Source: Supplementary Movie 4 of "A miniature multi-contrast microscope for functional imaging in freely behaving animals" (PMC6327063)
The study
The authors build a small, head-mountable microscope combining fluorescence, intrinsic optical signal and laser speckle contrast imaging, and test it in mouse brains.

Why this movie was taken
It is one of four movies mapping different signals around a 4 kHz sound. An awake, head-fixed female tetO-GCaMP x CaMKII-tTA mouse was imaged through a cranial window over the left auditory cortex. This movie shows cerebral blood flow (CBF), computed from speckle contrast under red laser light (10 ms exposure, about 15 frames per second), as fractional change from the pre-stimulus mean (1-3 s). It averages about 30 trials of 10 s, with a 300 ms tone at 3 s; data were resampled to 10 ms and smoothed in time (1 s window) and space. Jet colours: dark blue is low, red is high. Single panel; no clock, labels or scale bar in the frames shown. The microscope's field is about 3 x 3 mm. Playback is 1x; the file probably covers about 1-10 s of the trial (inferred from frame count).

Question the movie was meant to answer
Does blood flow across the imaged cortex change around the sound, and if so, when and where?

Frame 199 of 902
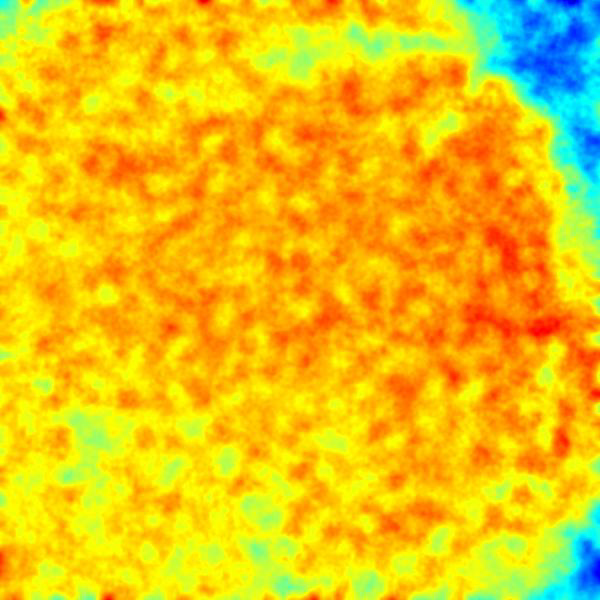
The system is the blood supply of the left auditory cortex in an awake mouse: pial arteries and veins on the surface, with penetrating arterioles and capillaries feeding neurons and astrocytes below. Moving red cells blur the laser speckle, so this map reports flow relative to its own 1-3 s mean, not vessel anatomy; GCaMP does not contribute to the signal. In sensory cortex generally, active neurons release signals such as nitric oxide and prostanoids, directly or through interneurons and astrocytes, that relax arteriolar smooth muscle. In awake mice, pial arteries were widest 1.3 to 2 s after the onset of a 0.3 s whisker stimulus [PMC7481125]. The 4 kHz tone tests whether flow rises here, and where.

This frame falls at about 3 s, around tone onset, too early for a vascular response. Yet flow has already changed: over the first 1.3 s of the file it climbs across the whole field, by about a quarter of the display range, from below to above its 1-3 s mean, then levels off. No tone drives that climb, so vasomotion, arousal or movement must; body movement also blurs speckle and can imitate flow. Flow is now slightly above its mean, highest toward the right side. The two corners have been falling since well before the tone. They lie beyond the curved rim where the responses in the companion calcium and blood-volume movies end, so they are probably window margin, not tissue losing blood supply.

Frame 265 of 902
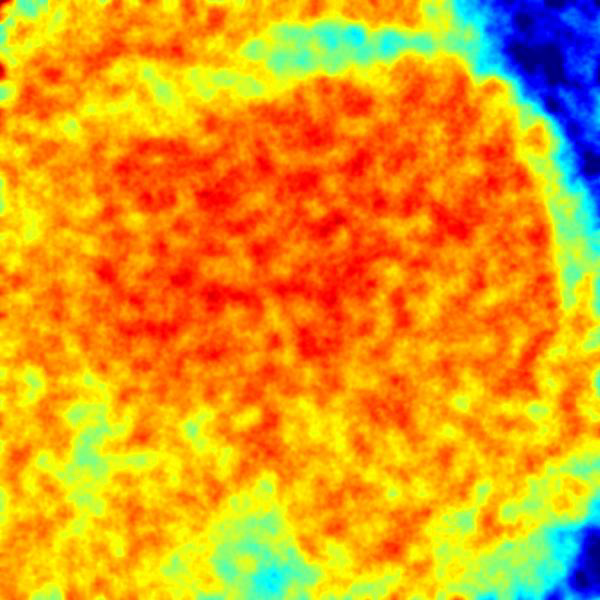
The cortical blood supply is beginning to respond. At about 0.65 s after tone onset by the inferred timing, perfusion is climbing across a broad central territory. The early, mild elevation near one edge fades, then flow rises over the middle of the field, mostly in the second half of this interval. This timing fits neurovascular coupling: sound-driven neurons probably trigger arteriolar dilation, which speeds red cells through the local microvessels. In the companion calcium movie the neurons' signal starts up about 0.15 s after tone onset and the central flow only about 0.2 s after that. Because calcium does not move ahead of the tone, the 1 s smoothing appears to average mainly the preceding second, so it delays and stretches the rise. Arousal from the sound could add to such a wide rise.

Two elongated or patchy zones, toward opposite margins, do not share the increase and drift lower. The upper one lies at or beyond the window rim, so its low signal need not describe cortex.

The corner regions keep falling at first, reaching their lowest about 0.5 s after onset, then edge upward. Since that fall began before the tone, the tone did not start it, and a movement or margin artefact beyond the rim is the likeliest reading.

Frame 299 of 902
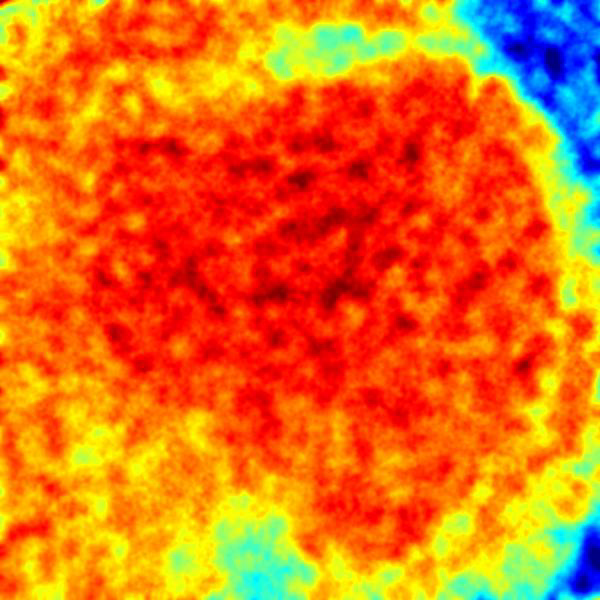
The cortical vessels are still speeding up flow, although the tone ended about 0.7 s ago by the inferred timing. Arteriolar smooth muscle does relax more slowly than neurons fire, but this lag alone cannot show it: the companion calcium signal, smoothed the same way, is also still rising at this point, so much of the delay comes from the 1 s averaging. Perfusion climbs through the interval without reaching a plateau, strongest across the central territory, while the high-flow region widens toward the lower margin. Such breadth could reflect dilation spreading along arterioles, a wide sound-driven area or arousal; flow alone cannot separate these.

Within the center, patches and short branching streaks strengthen in place. They might be small vessels with larger increases, but the 1 s smoothing also makes speckle noise persist, so their persistence is weak evidence.

The elongated low zone near the upper margin shrinks slightly and the lower-left patch largely fills in, whereas the lower-middle patch stays low. The large corner deficit begins to ease while the center still rises, which favors transient movement or an edge artefact there over sustained flow loss.

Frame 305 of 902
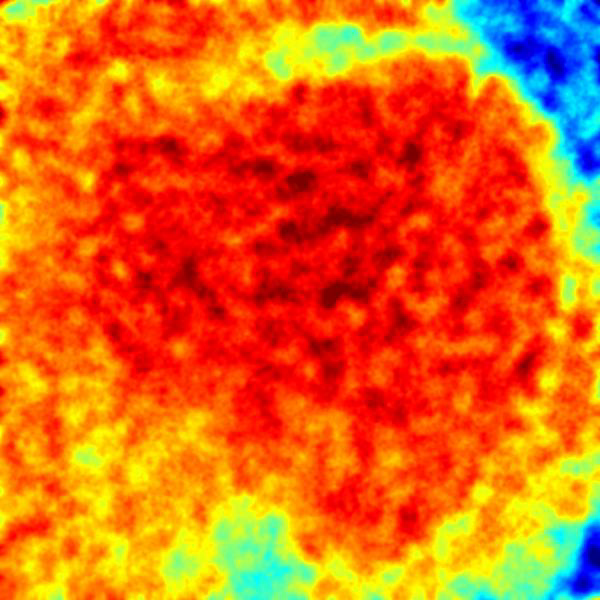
The cortical vessels are still carrying more flow, about 1.05 s after tone onset by the inferred timing, and the rise has not peaked. Over this short 0.06 s interval the gain is small and shared: the center, both flanks, the upper marginal zone and even the corners beyond the window rim gain by similar amounts, while the lower-left cortex does not. The strongest central patches intensify and enlarge, but they ride on that common step. Because areas without responding cortex take part, the gain says little about arteriolar dilation in the center.

Nearly all of it arrives in one abrupt step. Arteriolar muscle cannot relax that quickly, and such steps recur about 16 times a second, close to the camera rate, so each is probably one new camera picture entering the smoothed map.

One short link between two strong patches fades while those patches strengthen. This weakens my earlier suggestion that the branching streaks are small vessels, and makes residual speckle noise more likely.

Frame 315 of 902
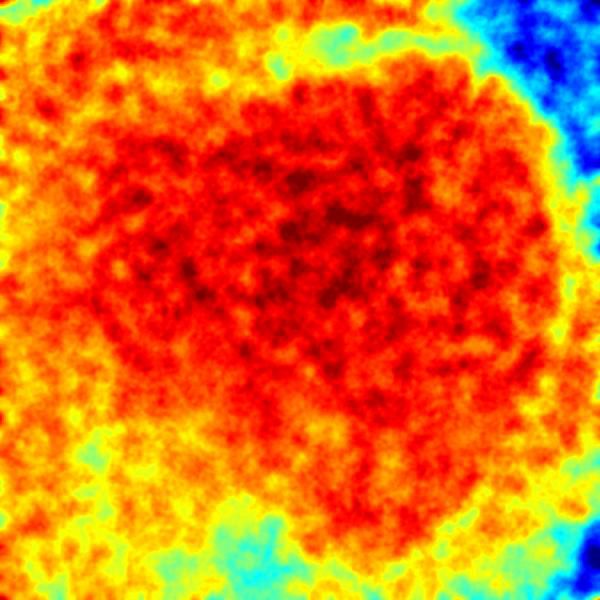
The cortical vessels are holding their raised flow and perhaps still gaining slowly, about 1.15 s after tone onset by the inferred timing. Central perfusion first slips back slightly, then recovers and ends marginally above its starting level, with the strongest flow covering more of the middle of the field. This is compatible with arterioles still dilating, but the net gain is close to the flicker between frames.

Arteriolar muscle is too slow to produce the dip and recovery within 0.1 s. Heartbeat pulsation is fast enough, but trial averaging and 1 s smoothing should largely remove it. The dip also undoes much of the previous sudden step, supporting a processing or encoding origin for both.

Fine central patches rearrange, some joining while others weaken, so they still look more like residual speckle noise than mapped microvessels. Flow toward the lower-left margin eases slightly while the center holds, hinting that the response is not uniform across the cortex. The other marginal low zones and corner deficits barely change.

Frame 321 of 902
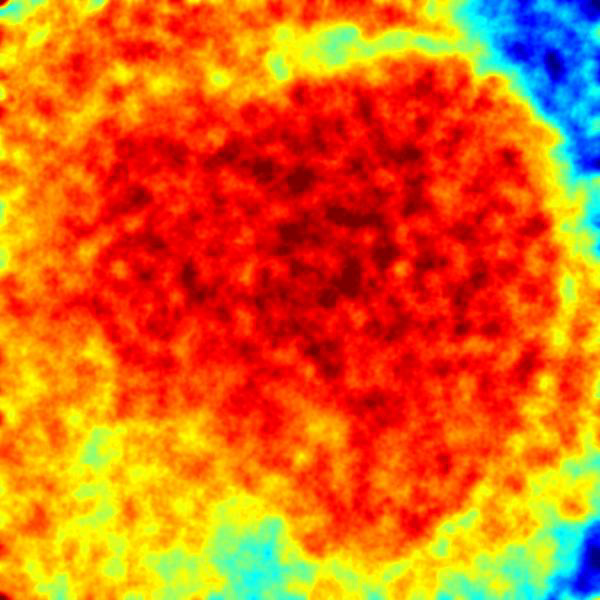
The cortical vessels are holding their raised flow, with a small central gain, about 1.2 s after tone onset by the inferred timing. Arteriolar muscle relaxing over hundreds of milliseconds would add little in 0.06 s, so a near-steady map is expected and does not show that dilation has peaked. The original camera took only about one picture in this time, so the 10 ms frames are largely interpolated and cannot resolve faster vascular events.

Perfusion rises slightly, slips, then rises again, mostly between two neighbouring frames. This repeats the earlier jumps and again points to processing or encoding.

Several of the strongest central patches enlarge in place while a neighbouring one weakens, and no front of rising flow moves outward. This gives no sign of dilation spreading along arterioles during the interval, though it is too short to exclude it. Flow toward the lower-left margin stays lower than in the center, and the low marginal zones and corner deficits barely change.

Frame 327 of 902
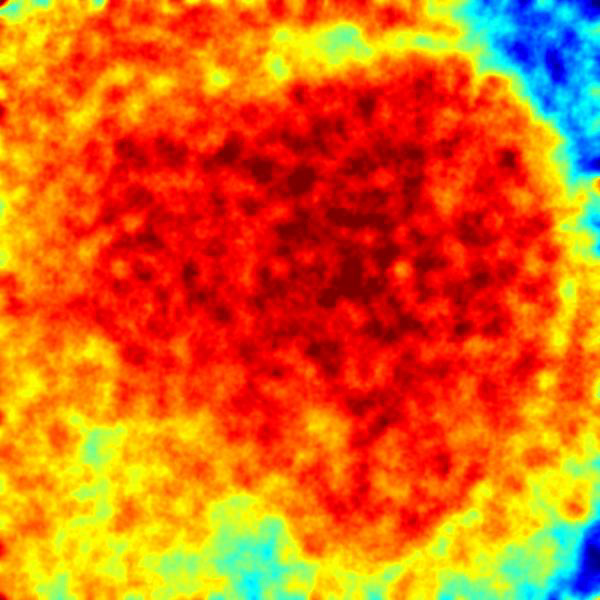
The cortical vessels are holding their raised flow, about 1.27 s after tone onset by the inferred timing, with another small central gain that follows a brief dip. The dip-and-return is again too fast for arteriolar muscle, so only the slow trend across intervals bears on dilation, and that trend still shows no clear decline.

The gain is uneven: patches in the center and on the side nearer the large corner deficit strengthen or join, while some on the opposite side of the territory weaken. This could be a slight shift in where perfusion is rising, but it is no larger than the earlier patch rearrangements. The strongest patches now sit at the top of the scale, so further increases there could be hidden and an apparent plateau would not prove a peak.

The large corner deficit and the low zone along the upper margin ease slightly, in keeping with the recovery seen earlier, while the lower-middle zone stays low.

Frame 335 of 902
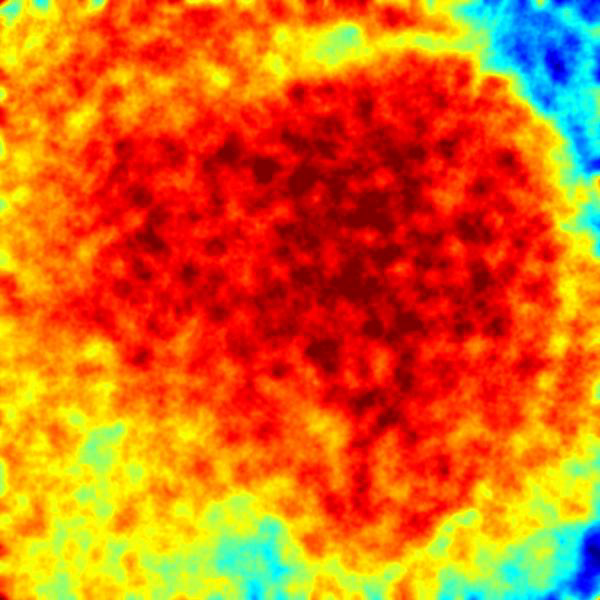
The central cortical vessels are still gaining flow, about 1.35 s after tone onset by the inferred timing, so arteriolar dilation has probably not peaked. After a slight dip, the strongest central patches enlarge and partly merge. A small weak spot among them fills in progressively across the interval, which fits a slow rise better than the abrupt dips and returns do, though 1 s smoothing would make drifting speckle noise look equally gradual.

The cortex near the lower margin does not join in: flow there holds or slips slightly, including toward the lower corner deficit. The contrast between center and edge therefore grows a little, which favors a response centered on sound-driven cortex over a uniform arousal effect. Uneven illumination or focus toward the edges could produce a similar pattern, and the change is small.

The large upper corner deficit and the neighbouring low zone ease slightly. Because the lower corner does not recover with them, one shared movement artefact may not explain both corners.

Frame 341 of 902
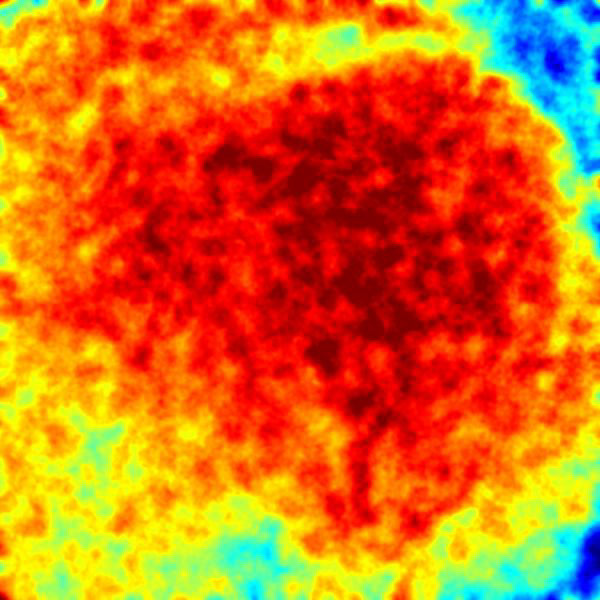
The central cortical vessels keep their raised flow and perhaps gain a little more, about 1.4 s after tone onset by the inferred timing. Several of the strongest patches join, but most of this appears in one 10 ms step, too abrupt for arteriolar muscle, so the interval adds little evidence of further dilation.

The surrounding cortex does not gain with the center: some patches on both flanks of the territory weaken slightly. This continues the center-edge contrast and is compatible with a locally driven response, though the differences are close to the patch noise.

A narrow streak running from the center toward the lower margin becomes more continuous, and does so gradually. It is probably a pial vessel carrying faster flow: it lies over a branch that gains blood in the companion blood-volume movie and shows as an absorbing vessel late in the calcium movie. The match does not tell whether it is an artery or a vein. The large upper corner deficit no longer clearly eases, and the lower corner stays low, so the recovery seen earlier is not steady.

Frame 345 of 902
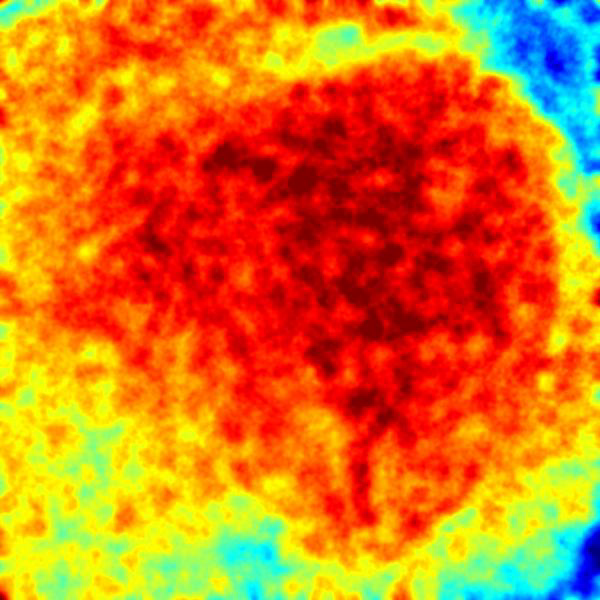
The central cortical vessels still carry strongly raised flow, but the map gives back a little of its gain at about 1.44 s after tone onset by the inferred timing. The strongest central patches shrink and partly separate, in small steps rather than one jump, and perfusion in the left and lower-left cortex also eases slightly. This could be the first sign that arteriolar dilation is levelling off. However, the interval is only 0.04 s, shorter than one original camera exposure cycle, and earlier dips of this size reversed, so it does not show a peak or the start of constriction.

Because center and flank slip together, a field-wide fluctuation or processing fits better than arterioles in one region starting to constrict. The joining of patches noted last time largely reverses, confirming that it was not further dilation. The streak over the probable pial vessel loses about as much as its surroundings, as a shared fluctuation would make it. The corner deficits do not clearly change.

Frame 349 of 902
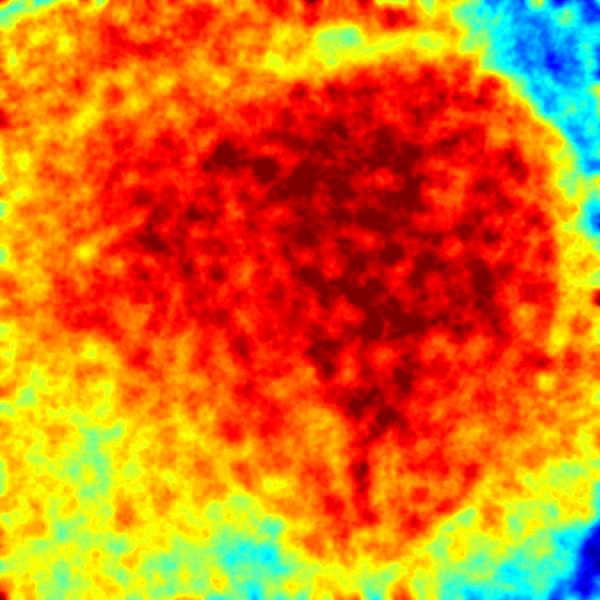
The central cortical vessels keep their raised flow and regain part of what they lost in the last interval, at about 1.48 s after tone onset by the inferred timing. The strongest central patches enlarge and rejoin, so the earlier slip was not clearly the start of arteriolar constriction. Most of this gain comes between two neighbouring frames, too fast for smooth muscle, so it does not show renewed dilation either. The lower-left cortex barely changes, leaving the center-edge contrast in place.

The streak toward the lower margin holds its level, within the flicker, so nothing here changes its reading as a probable pial vessel.

The upper corner deficit eases, while the lower corner barely moves. The upper corner lies beyond the window rim, so its easing probably reflects movement or the margin, not tissue regaining supply.

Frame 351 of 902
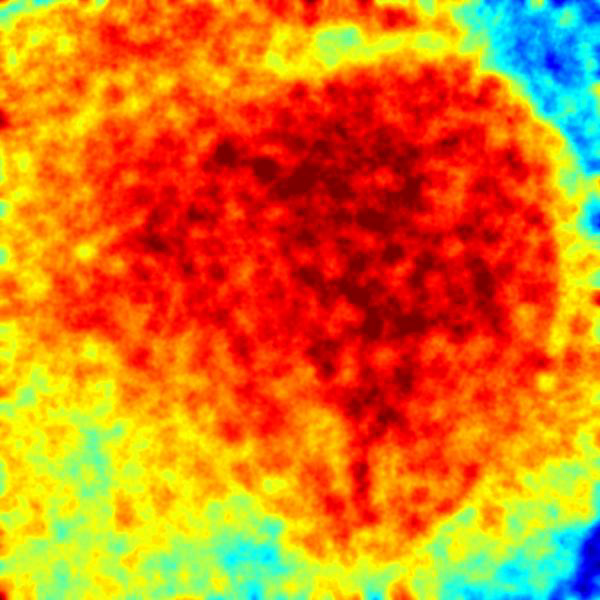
The central cortical vessels still carry strongly raised flow at about 1.5 s after tone onset by the inferred timing, and nothing in this interval shows a change in arteriolar tone. The strongest central patches shrink and partly separate, giving back much of the gain of the last interval, but this takes only 0.02 s, less than the spacing between original camera pictures. Smooth muscle cannot constrict that fast, so interpolation, processing or encoding is the likelier source.

Perfusion in the left part of the territory also slips slightly, while the main patches keep their positions. A small loss without rearrangement looks more like a shared fluctuation than one set of vessels changing its supply. The repeated gain and loss around a high level fits flow nearing a plateau, but patches at the top of the scale could hide further increases.

The streak toward the lower margin and both corner deficits barely change, so the recovery suggested last time at the lower corner gains no support.

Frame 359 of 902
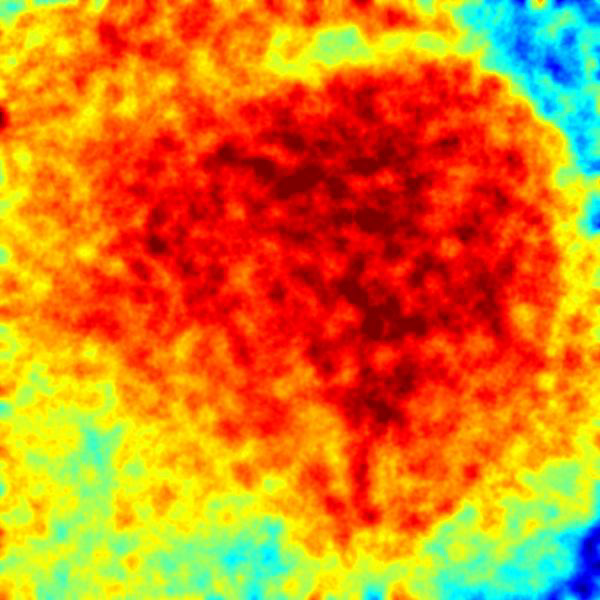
The central cortical vessels still carry strongly raised flow at about 1.58 s after tone onset by the inferred timing, but the gain seems to have stalled. Central perfusion recovers briefly and then slips, ending slightly below where it began. The main patches stay in place, so the same region remains supplied. This fits arteriolar dilation levelling off, though the interval spans little more than one original camera period and the net loss is close to the flicker, so it does not establish a peak.

The flanking cortex eases more: flow in the left part of the territory and toward the lower-left margin falls further than in the center, and the low zone along the upper margin no longer fills in. The lower-left has in fact been declining since about 1 s after onset, while the center was still rising, so flow is receding first where the increase was weakest.

The streak toward the lower margin persists while its surroundings weaken, as the pial vessel beneath it would allow. The upper corner deficit eases against this trend and the lower corner does not.

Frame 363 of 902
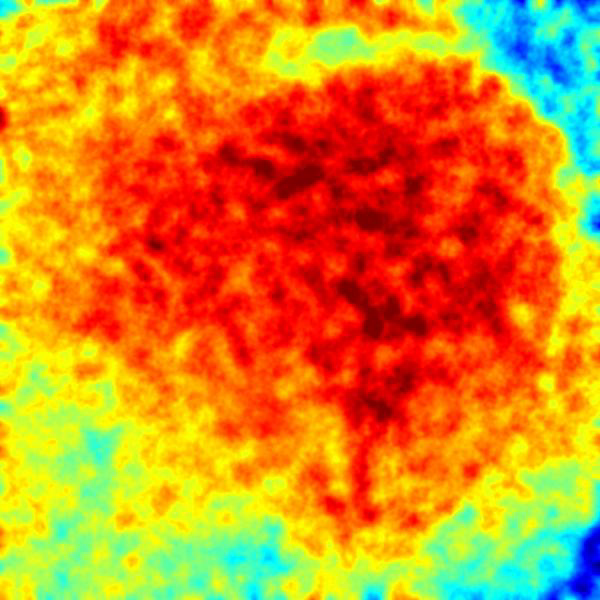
The central cortical vessels still carry strongly raised flow at about 1.62 s after tone onset by the inferred timing, but the response now seems to be easing from its highest level. The strongest central patches shrink and separate progressively without rebounding, extending the loss of the previous interval. Areas that had been at the top of the scale drop below it, so saturation is not hiding a further rise there. Arterioles may have stopped dilating and begun to regain tone as the brief neuronal drive wears off, though 0.04 s is under one original camera period and earlier dips reversed.

The left flank and the cortex toward the lower-left margin weaken a little more than the center, so the decline is broad but not even. Since they also turned down earlier, the weakly responding cortex appears to be leading the recovery. The streak toward the lower margin loses less than the cortex beside it, so it stands out more as a pial vessel. The corner deficits barely change.

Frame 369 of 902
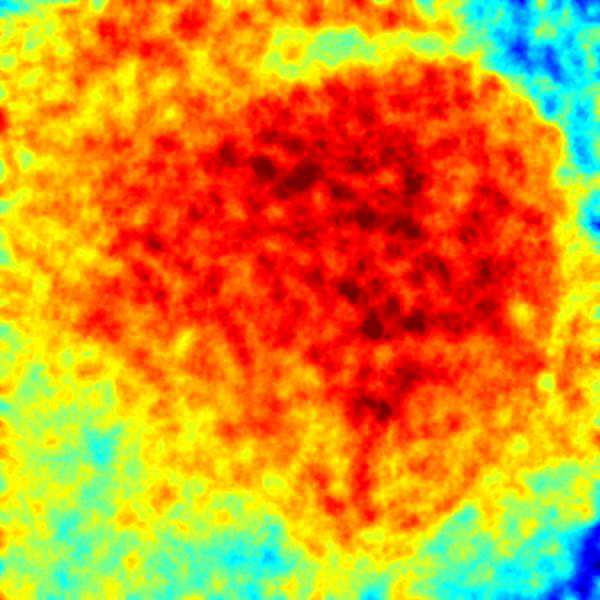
The central cortical vessels still carry strongly raised flow at about 1.68 s after tone onset by the inferred timing, but perfusion keeps easing. The strongest patches enlarge briefly, then shrink, and the lower central cluster breaks apart. Much of the loss falls in one 10 ms step, too abrupt for arteriolar muscle, so only the net decline bears on vessel tone. That decline has now continued, with short rebounds, for roughly 0.2 s, about three original camera periods. This makes a turn past peak flow more plausible, probably as dilating signals from the briefly driven neurons fade and arterioles begin to regain tone. A fall in arousal could contribute.

The left and upper-left cortex also weakens, so the decline is broad, not confined to the center. A few central patches strengthen slightly, which looks more like speckle noise than local vascular recruitment. The streak toward the lower margin thins with its surroundings. The upper corner deficit eases slightly as the center falls, while the lower corner does not, so the two corners still lack a single explanation.

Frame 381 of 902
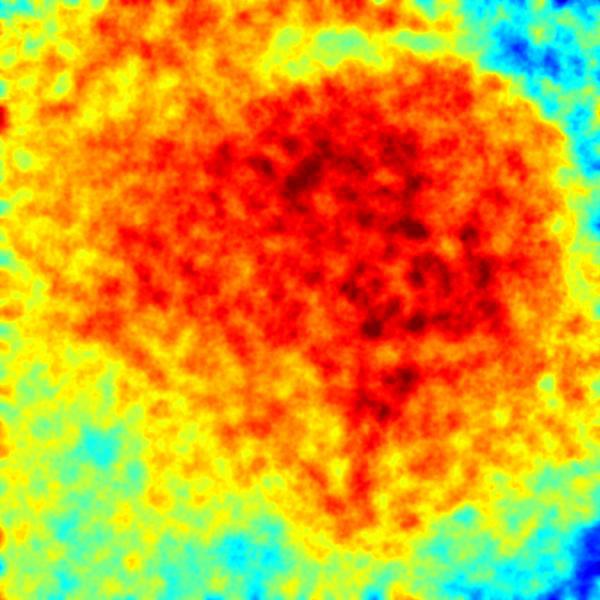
The central cortical vessels still carry strongly raised flow at about 1.8 s after tone onset by the inferred timing, but perfusion keeps easing. After a brief gain, the strongest upper-central patches shrink and separate, recover partly and slip again, ending clearly below their start. The net decline now spans about 0.3 s, several original camera periods, which strengthens the case that central flow peaked near 1.4 s. Dilating signals from the briefly driven neurons are probably fading, letting arteriolar muscle regain tone, although falling arousal could contribute.

The left and upper-left cortex loses flow too, while the right and lower-right part of the territory holds better, its patches rearranging more than weakening. That side lies over the strongest calcium focus in the companion movie, so slower vascular recovery there is plausible.

The streak toward the lower margin persists and connects more continuously with the center while its surroundings ease, as faster flow in the pial vessel beneath it would show. Both corner deficits ease as the center falls, so one shared movement or margin artefact is possible.

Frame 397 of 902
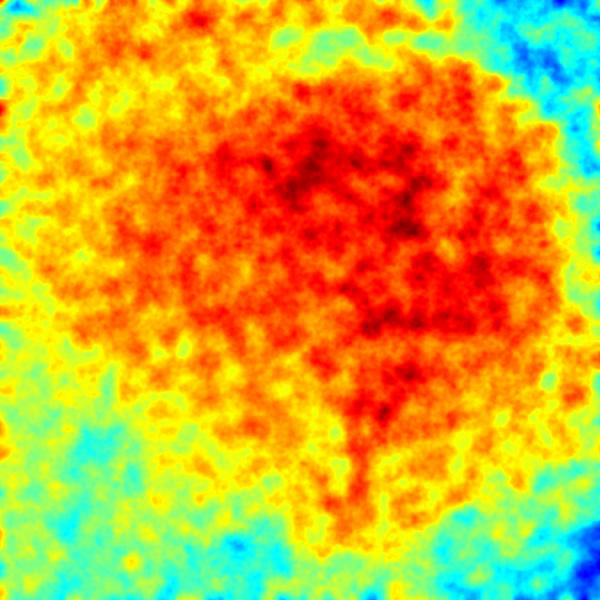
The cortical vessels are losing flow, although the center remains strongly perfused about 1.96 s after tone onset by the inferred timing. The net decline is larger than the earlier flicker and survives only a small, brief rebound over 0.16 s (about two original camera periods), so it fits arteriolar muscle regaining tone. The 1 s smoothing contributes to its evenness, and waning arousal remains possible.

The strongest patches in the lower-right center now shrink and fade too, but the right side of the territory still loses less than the center or the left, so its slower recovery is probably not just patch noise. The high-flow territory narrows toward the center and right as the left and upper-left cortex falls.

The streak toward the lower margin now stands out most from the cortex beside it, at about the time blood volume peaks in the companion movie. A pial vessel that stays engorged after the surrounding capillaries slow would look like this. The low zones along the upper and lower-left margins deepen slightly, and the upper corner deficit no longer eases.

